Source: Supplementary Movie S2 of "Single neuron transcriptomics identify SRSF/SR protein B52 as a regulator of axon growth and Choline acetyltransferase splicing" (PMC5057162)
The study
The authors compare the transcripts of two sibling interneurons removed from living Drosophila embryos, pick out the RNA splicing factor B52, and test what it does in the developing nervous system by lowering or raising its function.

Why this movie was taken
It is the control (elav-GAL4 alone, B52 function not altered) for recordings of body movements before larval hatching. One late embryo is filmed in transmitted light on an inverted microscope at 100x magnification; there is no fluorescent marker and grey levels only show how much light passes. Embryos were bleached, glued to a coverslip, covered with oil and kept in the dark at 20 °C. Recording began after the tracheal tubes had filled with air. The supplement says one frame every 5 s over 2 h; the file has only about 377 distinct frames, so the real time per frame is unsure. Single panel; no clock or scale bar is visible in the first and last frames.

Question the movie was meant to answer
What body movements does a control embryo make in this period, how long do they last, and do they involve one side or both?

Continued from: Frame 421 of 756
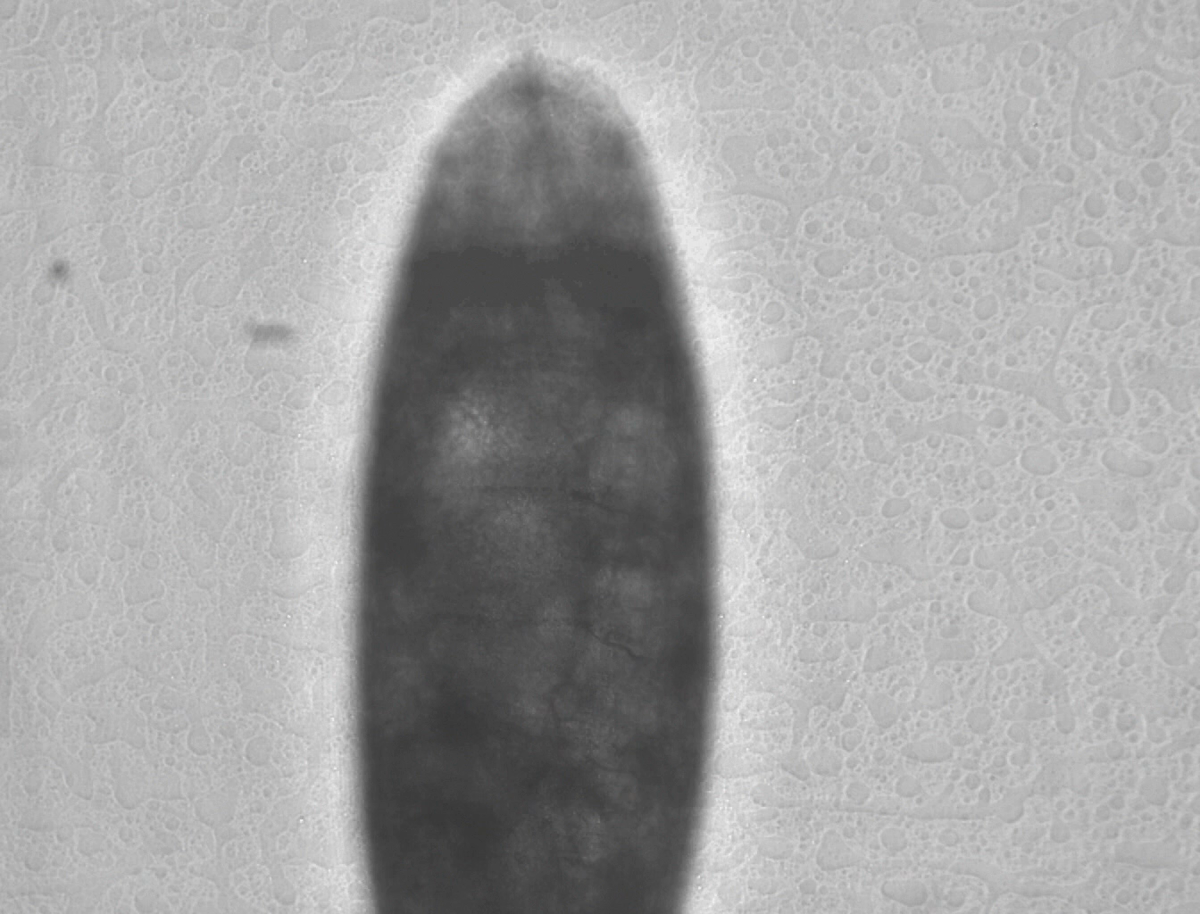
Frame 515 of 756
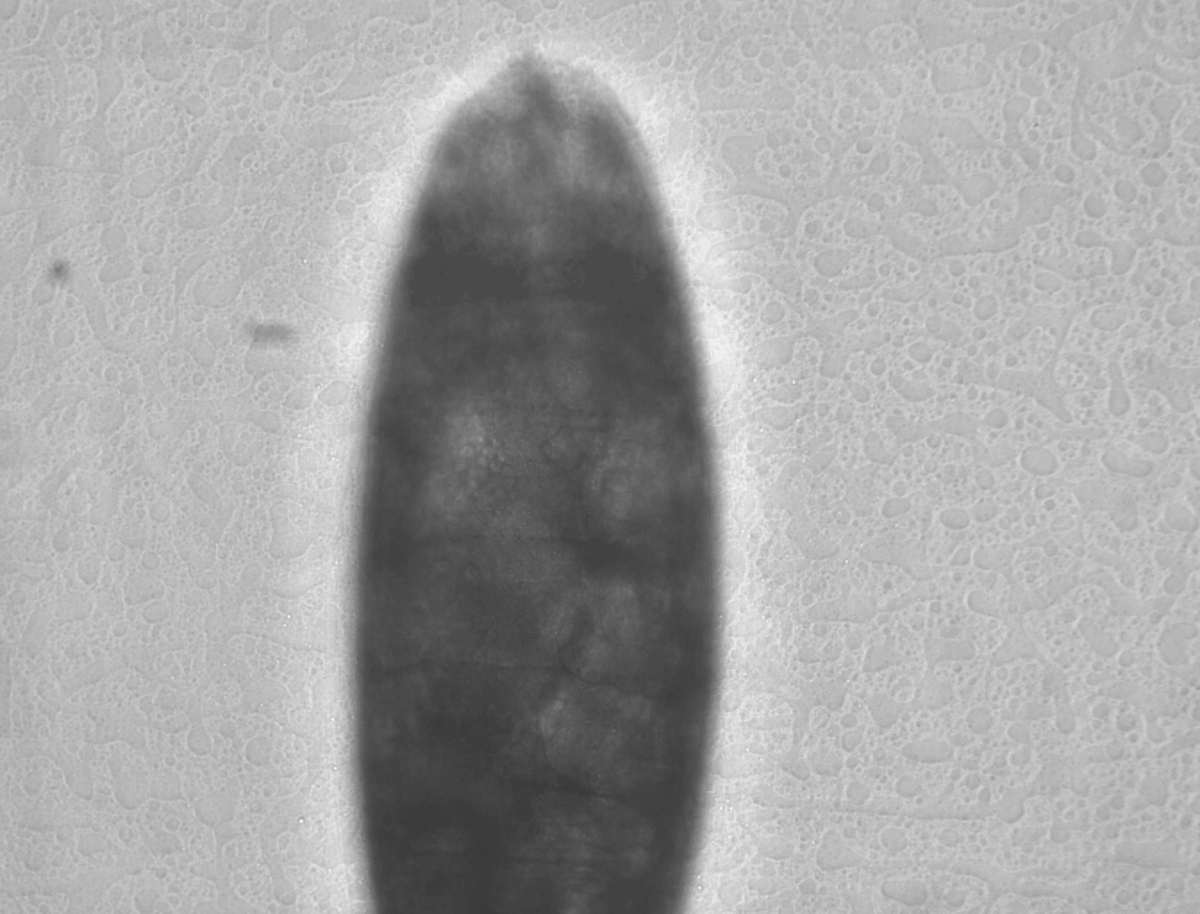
The larva makes a second long bout of movement, with the head turning to alternate sides, and then settles into a more symmetric pose. The head's dark spot, probably the mouthparts, moves off the midline to one side, within a recorded step or two the head tilts to the other, and later it swings back and across again. One side probably shortens more than the other at each turn, although rolling would look similar. In crawling larvae such turns arise from asymmetric output of thoracic networks (PMC4446794).

The head also draws back repeatedly, by up to about 6% of the trunk's width, and once the whole trunk widens by about 4% on both sides, so bilateral shortening accompanies the turning. Later, pale gaps open along both rear flanks, then more on one side and later more on the other. Rear contraction is therefore mostly two-sided but not always equal, unless roll tilts one flank into view.

As activity fades, the dark band behind the head re-forms as two matched masses flanking a paler midline, which partly closes again. The pale trunk patches return nearly to their places, so this bout displaced the contents mostly reversibly. Farther back, a dark oblique streak remains on one side, perhaps a trachea or gut fold.

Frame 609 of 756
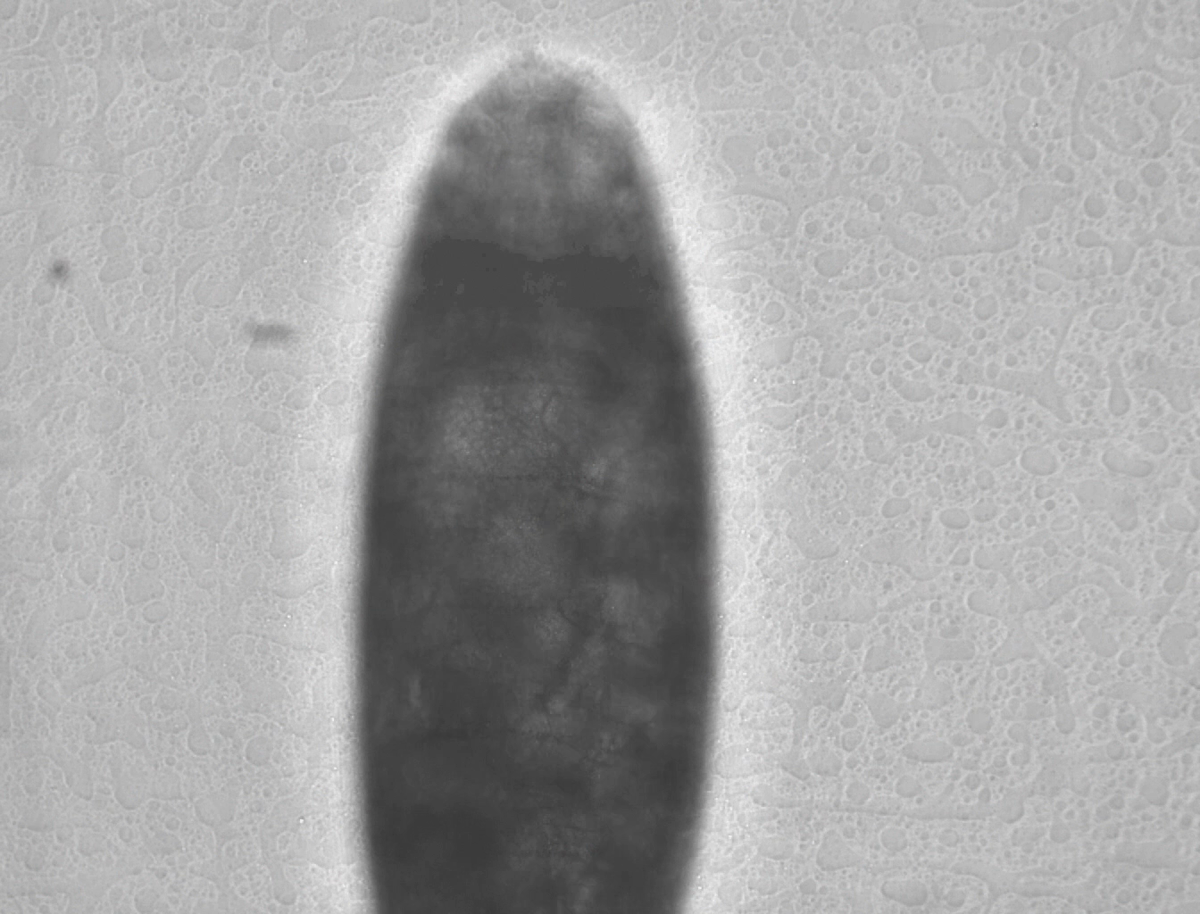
The larva makes its deepest shortening so far, recovers, and later contracts again in a way that leaves its head set back. In the first, the front end recedes for a single recorded frame by about 9% of the trunk's width, the dark band behind the head breaks up, and transverse lines cross the trunk, while the trunk widens on both sides. Longitudinal muscles on both sides probably fired together, folding the cuticle. By the next sampled moment the point has returned, and within a few frames the band and paired pale patches are back, so the recovery is almost elastic.

After a pause, a brief contraction sweeps the head and trunk and has a different result. The dark head does not return to the tip but stays back by about 4% of the trunk's width for the rest of the interval, while a pale cap keeps the old pointed outline. The head has probably withdrawn inside the membrane, leaving fluid in front of it, held by muscle tone or a changed seating of the body. The trunk's paired patches give way to a broader area reaching the midline, with fine branches and a thin transverse line; roll or gut shift could explain this. The oblique streak farther back persists, so it is a lasting structure.

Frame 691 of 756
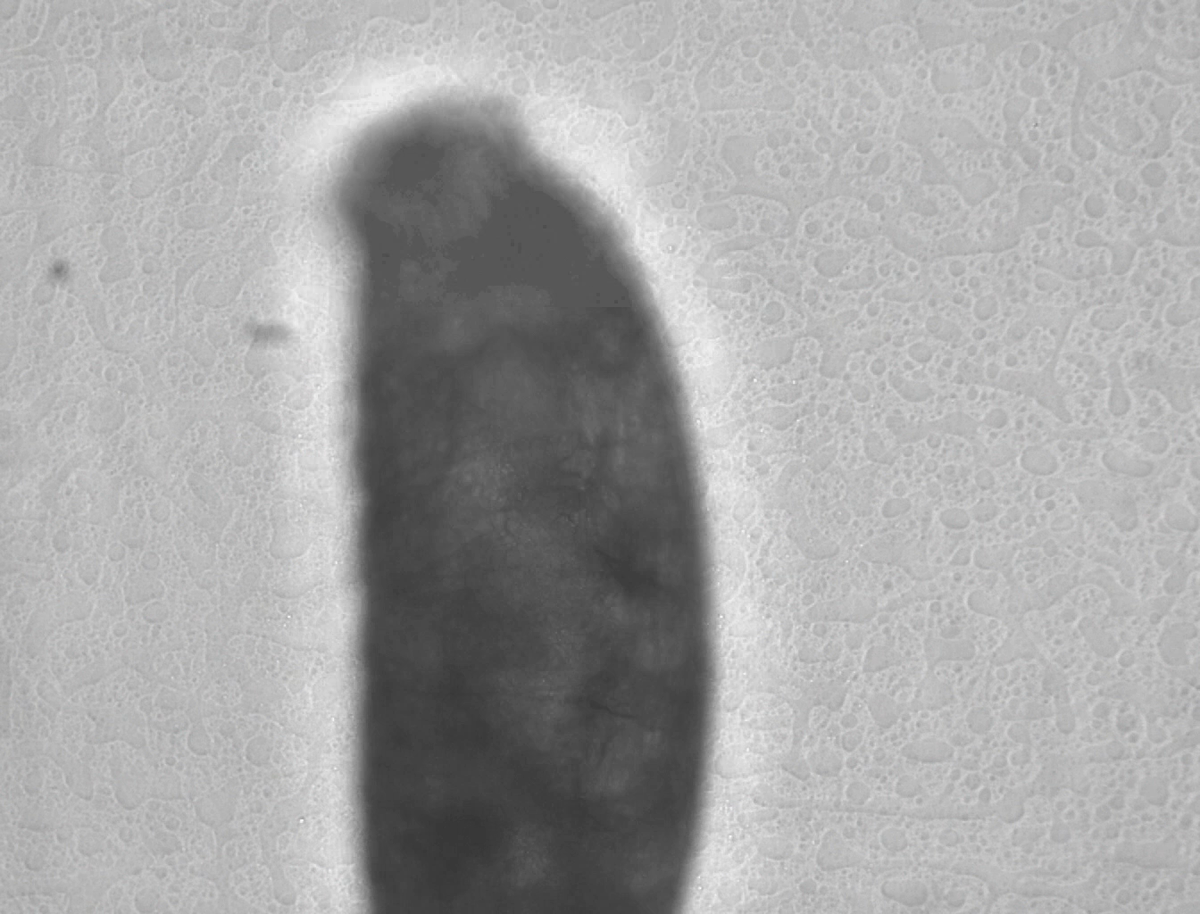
The larva begins to hatch, during a third long bout. While still enclosed, its head returns to the tip, turns to one side and then the other. The nub is then lost and the front turns round and blunt, probably as the membrane gives way. The head pushes slightly past the old tip and draws back twice, bends to one side, and then surges far beyond the tip as a narrow column. During the surge wide pale gaps open along both rear flanks, and one recorded step later along the flanks of the front trunk. This is a forward wave of two-sided contraction, which probably drives fluid into the head and pushes it through the opening.

The head withdraws, swings to both sides, and surges a second time behind another rear-to-front contraction before retreating again. Now it is bent strongly to one side, the clearest one-sided bend so far, with a step at one shoulder that may be the torn edge. Longitudinal muscles on the inner side probably shorten more; swings to both sides argue against simple deflection by an off-centre opening. In other work mouth hooks help tear the membrane, but no tearing is visible here. The emerging head confirms that the tapered end is anterior.

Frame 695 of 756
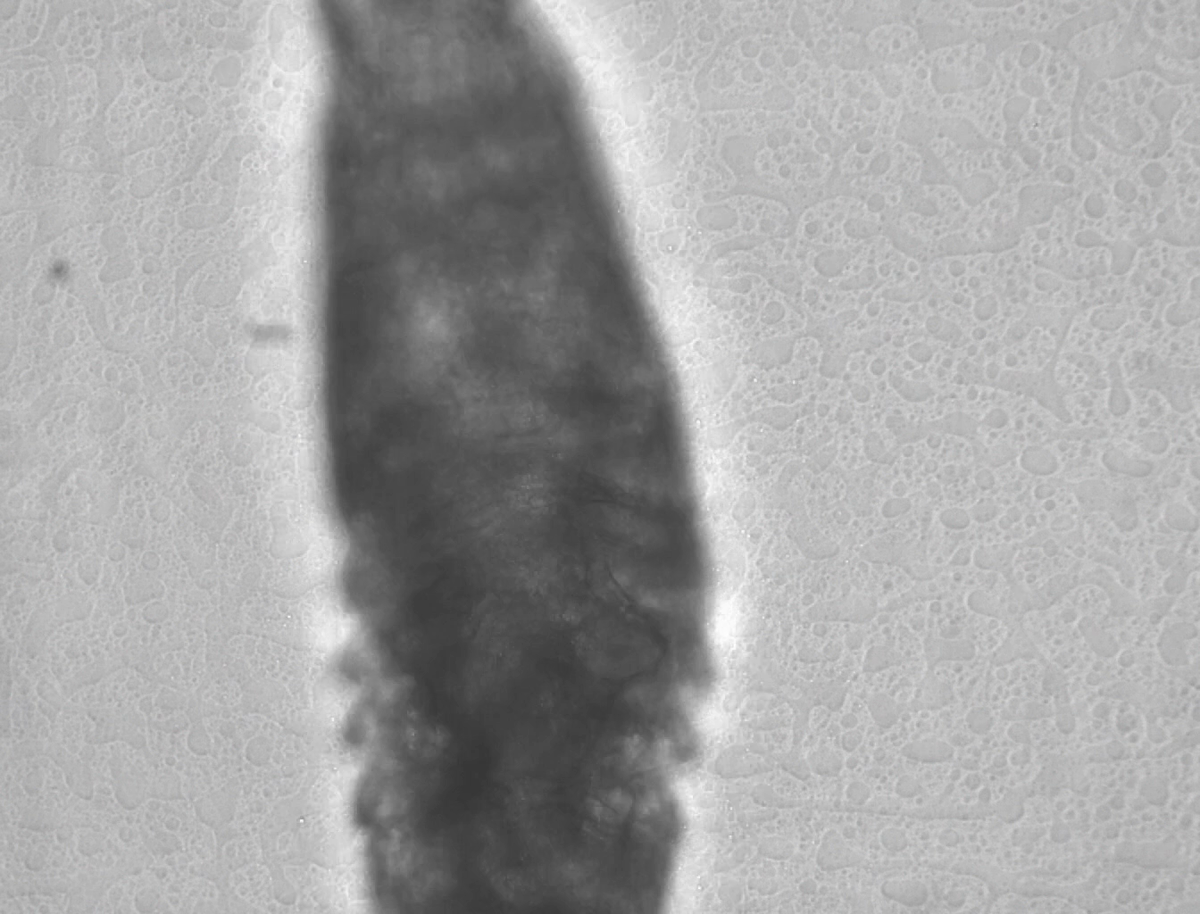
The larva drives much more of its body out of the shell than in the two surges before. First the head shoots well past the old tip as a narrow column, still slanting to the side of the last bend, with a notch at its base that could be the membrane rim or a flexion crease. Folds and fine tracheal branches spread across the trunk behind it. The front trunk then becomes a smooth, tapering column and the notch disappears; one flank pushes beyond the former shell outline, so the membrane probably no longer confines it there.

Farther back, both flanks become lumpy around a narrower dark core. This is probably emptied membrane crumpling as the body leaves it, though folded cuticle of shortened rear segments is possible. Rear contraction with front extension would fit the forward peristalsis known from crawling larvae and resembles the preceding surges, but two steps here cannot show a wave. Matched flanks favour bilateral drive, so the bend was probably a brief steering movement or deflection.

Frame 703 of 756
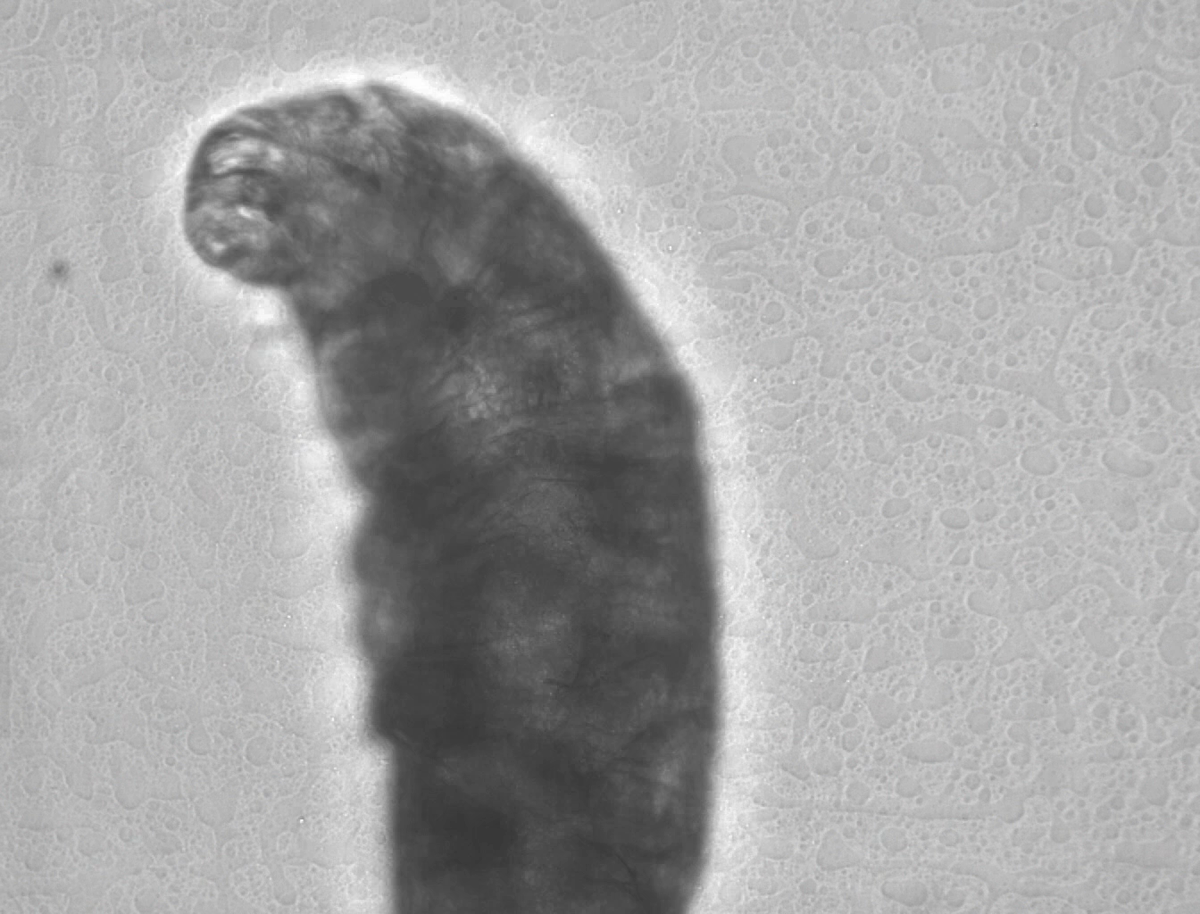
The larva retreats partway, pauses, then bends its head sharply to one side, the clearest one-sided movement so far. First the head draws back and broadens while the rear trunk smooths out, its lumpy flanks gone within one recorded step. Contents probably shifted rearward as the front shortened and the rear re-extended. The earlier choice of emptied, crumpling membrane is therefore less secure: a refilled membrane and reopened cuticle folds fit equally well.

The larva then holds almost the same pose, with paired pale patches and fine transverse lines staying in place, so its muscles are probably near steady tone. Next the front trunk curves strongly: the inner flank buckles into scallops while the outer flank stays taut, as expected if longitudinal muscles contract more on the inner side. The rear trunk stays straight, perhaps held by membrane whose rim may form the persistent step. The folded head tip is now sharp, so the head has probably also tilted into focus. This could be searching or working free, but its purpose is not visible.

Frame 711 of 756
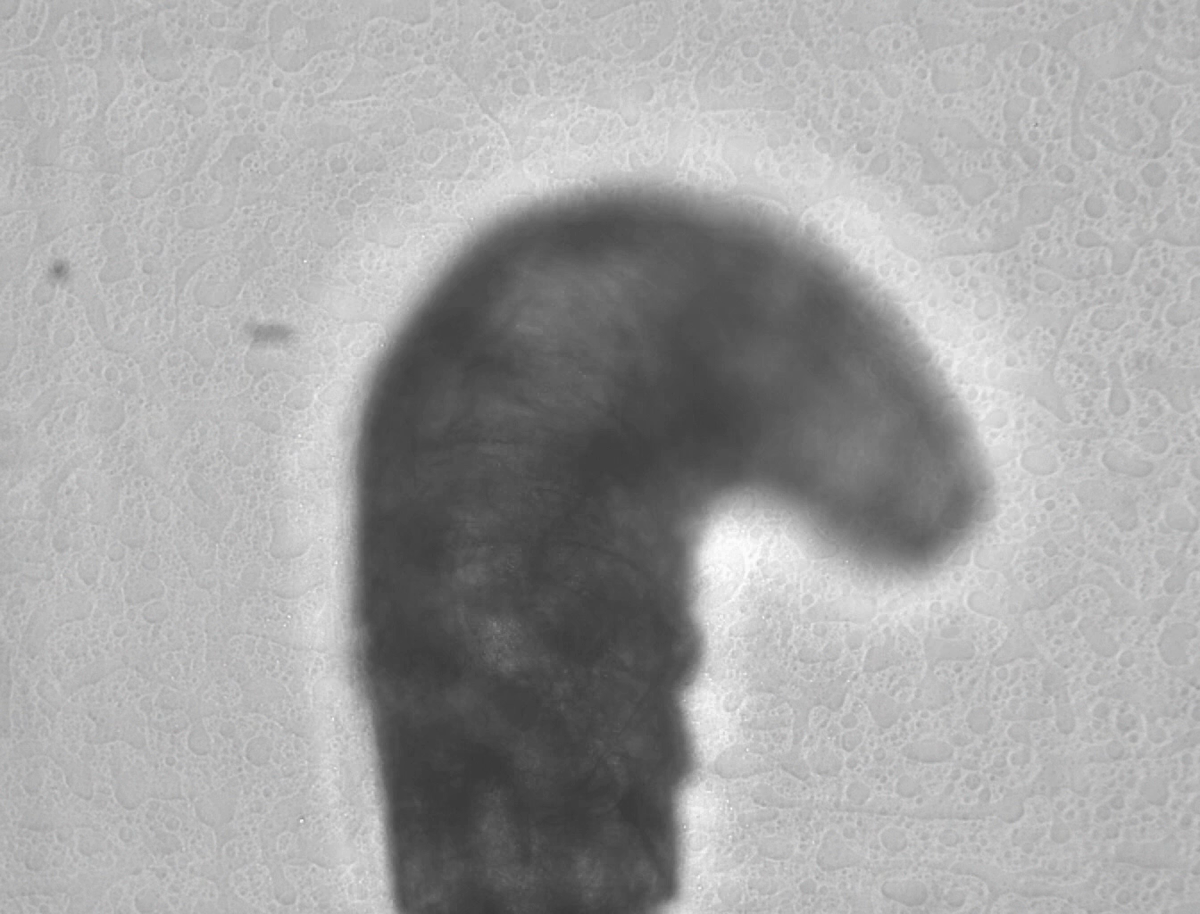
The larva now sweeps its front end from side to side, with a forward reach between opposite bends, while its rear trunk stays anchored. It first unbends and stretches out, then folds almost at a right angle to the opposite side. Next it straightens and extends until the head leaves the field, and now it bends to that second side again, curling into a hook. Longitudinal muscles on the inner side probably shorten while the outer side lengthens; near-symmetric extension fits more balanced drive. Together with the head swings seen while it was emerging, the bends to both sides favour active turning, like the head casts of crawling larvae.

During the straight reach, both rear flanks become notched around a dark core, then fill out as the front retracts. This recurrence suggests a reversible exchange of volume, but does not separate rear contraction from membrane wrinkling. The hooked front is blurred, so it has probably lifted out of focus. Trapped membrane may still hold the rear.

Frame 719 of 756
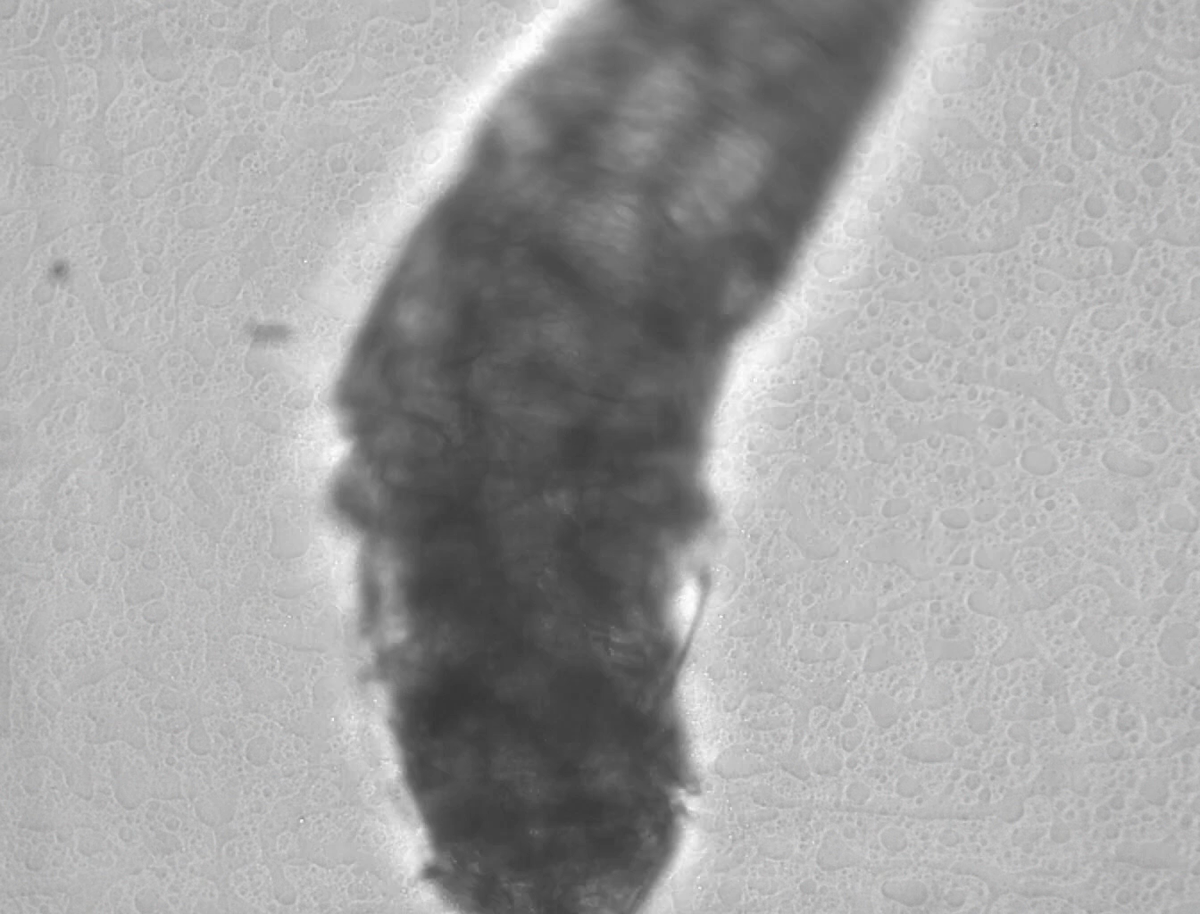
The larva keeps alternating long reaches with retraction and bending, as if working against a restraint at its rear. From the hook it swings to the opposite side in one recorded step and stretches until the head leaves the field. It then shortens into a blunt column, whose dark, blurred front has probably tilted out of the focal plane, and hooks again to the former side. Now it reaches far forward, slanting the same way. Turning to both sides implies that left and right longitudinal muscles can each dominate, while shortening and reaching probably need more balanced drive.

With each reach the rear flanks crumple around a dark core, then smooth largely as the front retracts. Beside one rear flank a thin strand now stands off the body across a clear gap. This looks like slack vitelline membrane and shifts the unresolved choice toward membrane wrinkling, although rear segments may also contract. The rear probably remains sheathed, so hatching is incomplete.

